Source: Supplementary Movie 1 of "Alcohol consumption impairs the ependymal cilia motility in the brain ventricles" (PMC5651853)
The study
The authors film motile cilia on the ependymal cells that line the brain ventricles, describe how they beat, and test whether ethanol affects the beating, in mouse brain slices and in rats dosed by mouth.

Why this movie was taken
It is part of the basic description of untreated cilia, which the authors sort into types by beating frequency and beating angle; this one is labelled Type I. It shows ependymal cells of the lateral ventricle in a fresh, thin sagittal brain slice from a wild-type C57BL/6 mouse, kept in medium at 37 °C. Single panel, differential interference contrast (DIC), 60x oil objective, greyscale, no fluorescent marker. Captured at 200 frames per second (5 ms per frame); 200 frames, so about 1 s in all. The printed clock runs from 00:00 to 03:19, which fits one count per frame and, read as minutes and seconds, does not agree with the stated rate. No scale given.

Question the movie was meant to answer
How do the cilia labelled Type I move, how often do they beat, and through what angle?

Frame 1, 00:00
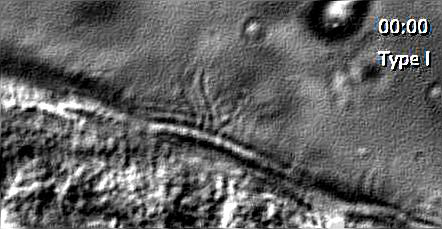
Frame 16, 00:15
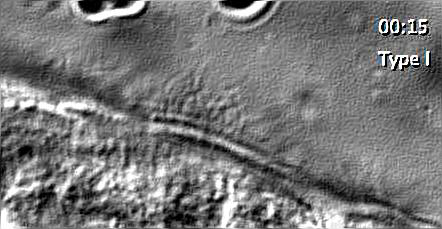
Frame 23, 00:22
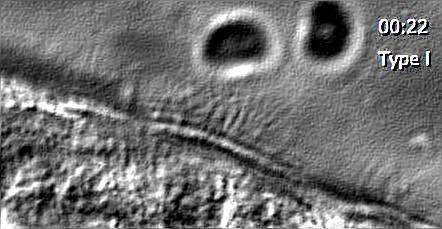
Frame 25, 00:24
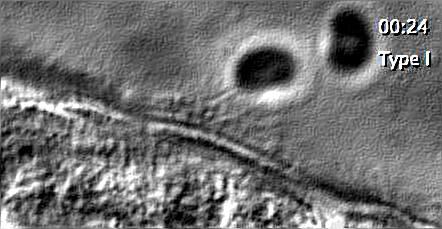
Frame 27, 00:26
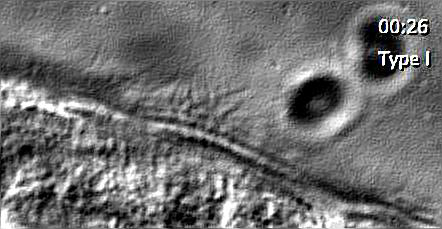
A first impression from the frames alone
The sharply resolved tuft cycles at about half the frequency that defines Type I. My count-by-count notes put the tuft's rise-and-lean cycle at about 27-30 ms (33-37 Hz). The upstream fringe flickers at about 62-70 Hz, and the class is set at 60 Hz or more. Intensity counting can double a frequency, because a cilium crosses a fixed point on both its forward and return strokes. The fringe could therefore beat near 33 Hz and look like 65 Hz. The alternative is that the fringe really is fast and the tuft belongs to a slower class on the same wall. The fringe is not an exact multiple of the tuft (about 65 against 37 Hz early, about 70 against 33 Hz late), so simple leakage of the tuft's second harmonic is unlikely. Doubling of the fringe's own rate remains open. Either answer affects how cilia are sorted into types.

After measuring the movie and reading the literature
Slow tuft in the movie labelled fast cilia
In a movie shown as an example of brain cilia beating at least 60 times a second, the clearest tuft beats only about 35 times a second, while blurrier cilia at both edges of the same field flicker near 65 and, on one side, seem to swing at that rate.

Movie 1 is the paper's example of Type I cilia, defined as beating at 60 Hz or more through less than 90 degrees. Its most visible cilia do not beat that fast. The decisive test, tracing single cilia in tuft and fringe, cannot be done on this film, so what follows rests on pooled signals from one second of one field.

The sharp tuft on the crest stands up and leans over every 5-6 frames. The pooled direction of its cilia cycles at 35 Hz, above every one of 500 frame shuffles, slowing from about 37 to 30 Hz.

At the two edges of the field the rhythm is faster. Far left, brightness fluctuates at 66 Hz; at the right, near 65 Hz; 0 of 120 shuffles match either, and 0 of 6 tissue and fluid boxes show it. Larger boxes, and the fringe next to the tuft, fail the same test. At the right ciliary direction also peaks near 65 Hz in 3 of 3 tiles, though significantly in only 1 (p=0.003). At the left direction shows nothing in 3 tiles.

Is 65 Hz a doubled 33 Hz? A cilium crosses a point twice per beat, and doubling can dominate: in 11 of 36 injections of a 33 Hz bundle into the movie's own shuffled frames, the 66 Hz peak was the larger. But a clear 33 Hz peak remained in 36 of 36, and the film shows none. Published ependymal rates at 37 C (means 34-38, up to 52 Hz) favour caution, and a symmetric blur was not simulated. The tuft's own harmonic is unlikely: on the left the two drift in opposite directions.

So the reader's second alternative is better supported: one wall, two rates. Seen: the rates. Untested: why they differ, and whether the authors counted this tuft.

The paper does not report it. Power plus recovery stroke was counted as one beat, by eye, so intensity doubling is not in its stated method. Fig. 2 puts Types I and II on the same walls, so mixing is allowed but not shown. Movie 3, 'below 30 Hz', has patches at 48, 26 and 64 Hz. The commentary from the same laboratory already calls the classification premature.

Separately, the Type I still in Fig. 1a is the first frame of Movie 4, labelled ethanol-treated.

What would settle it: 500-1000 fps film of this wall with single-cilium angle traces. A 33 Hz angle in the fringe would overturn this reading.

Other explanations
1. Fringe beats at about 33 Hz and brightness doubles it (reader's first option). For: published rates at 37 C average 34-38 Hz, up to 52 Hz; noon mean 48 Hz in rat explants; leftmost tile's top direction peak is 32.4 Hz, though p=0.13. Against: injection test, 36 of 36; right direction signal. Note: the doubled peak can exceed the true one (11 of 36 injections), so peak height alone would mislead; it is the complete absence of 33 Hz that counts. An unresolved blur symmetric about mid-stroke could hide the fundamental and was not simulated. Likelihood 0.2-0.25 (left), 0.15 (right).
2. Second harmonic of the tuft. Against on the left: opposite drift. On the right both slow (67.2 to 62.1 Hz against 36.7 to 30.1), so drift is less decisive there; it rests on distance (about 120 px) and on 65 Hz missing as the top peak in the tiles between. Likelihood 0.04.
3. Codec, lamp or stage vibration. Against: 0 of 6 control boxes. Movie 7 does show such a tissue peak, so the check can find one. Likelihood 0.03.
4. Tuft aliased from above 100 Hz. Against: continuous stroke over 5-6 frames. Below 0.01.
5. Cause of the slow tuft is damage or ageing of the slice. For: slows within 1 s. Untested; would explain two rates, not remove them. Likelihood 0.3 as cause.

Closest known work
Nearest: PMC5651853 (opened), same movie: Types I and II on the same walls; beat rate per experiment. Nearest critique: PMC6945116 (opened), commentary co-signed by its senior author: differences may reflect cell location and viewing angle, classification premature. Neither measures rates within one field.
PMC9178357 (opened, passages): mouse third ventricle at 37 C, 34.2 +/- 9 Hz, range to 52 Hz, so rate spread is known; advises filming at 4 or more times the fastest rate (260 fps for 65 Hz).
PMC3555703 (opened, passages): rat fourth ventricle at 37 C, 36.4 Hz at 400 fps, near the tuft; photodiode underestimates.
PMC3607980 (opened, passages): intensity Fourier analysis agrees with direct counts at 34-52 Hz; argues against routine doubling.
PMC10442439 (opened, passages): rat explants, 48 Hz at noon, 36 at midnight; rate per piece, not per patch.
PMC7021727 (opened, passages): mouse lateral ventricle, rate measured per ciliary bundle; no types.
PMC3626944: search result only. The earlier third-ventricle classification (source ref. 20) was not found in the open collection, so not read.
Left as new: only that this Type I example field contains a 35 Hz tuft beside roughly 65 Hz fringes.

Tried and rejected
Brightness spectra of the tuft: nearly flat (34.4 Hz 1.13, 64.1 Hz 1.11 times the median), so direction was needed; the same flatness shows brightness can miss a visible beat. Left-fringe direction: nothing significant. First simulation had too little noise. With more noise direction could not find a true 33 Hz beat, so a blank direction signal in the left fringe says nothing either way. In those two simulations the 33 Hz brightness peak always beat the 66 Hz peak, but in the more realistic injection it did so in only 25 of 36 runs, so that claim was dropped and replaced by 'a 33 Hz peak is always present'. Same wall in Movies 1 and 4: best match 0.29, not convincing. Movie 7 as Type I replicate: rejected, tissue shakes. 90-93 Hz direction peaks at x 80-120 and 270-340 are near tissue shift peaks (86-89 Hz) and were left uninterpreted.

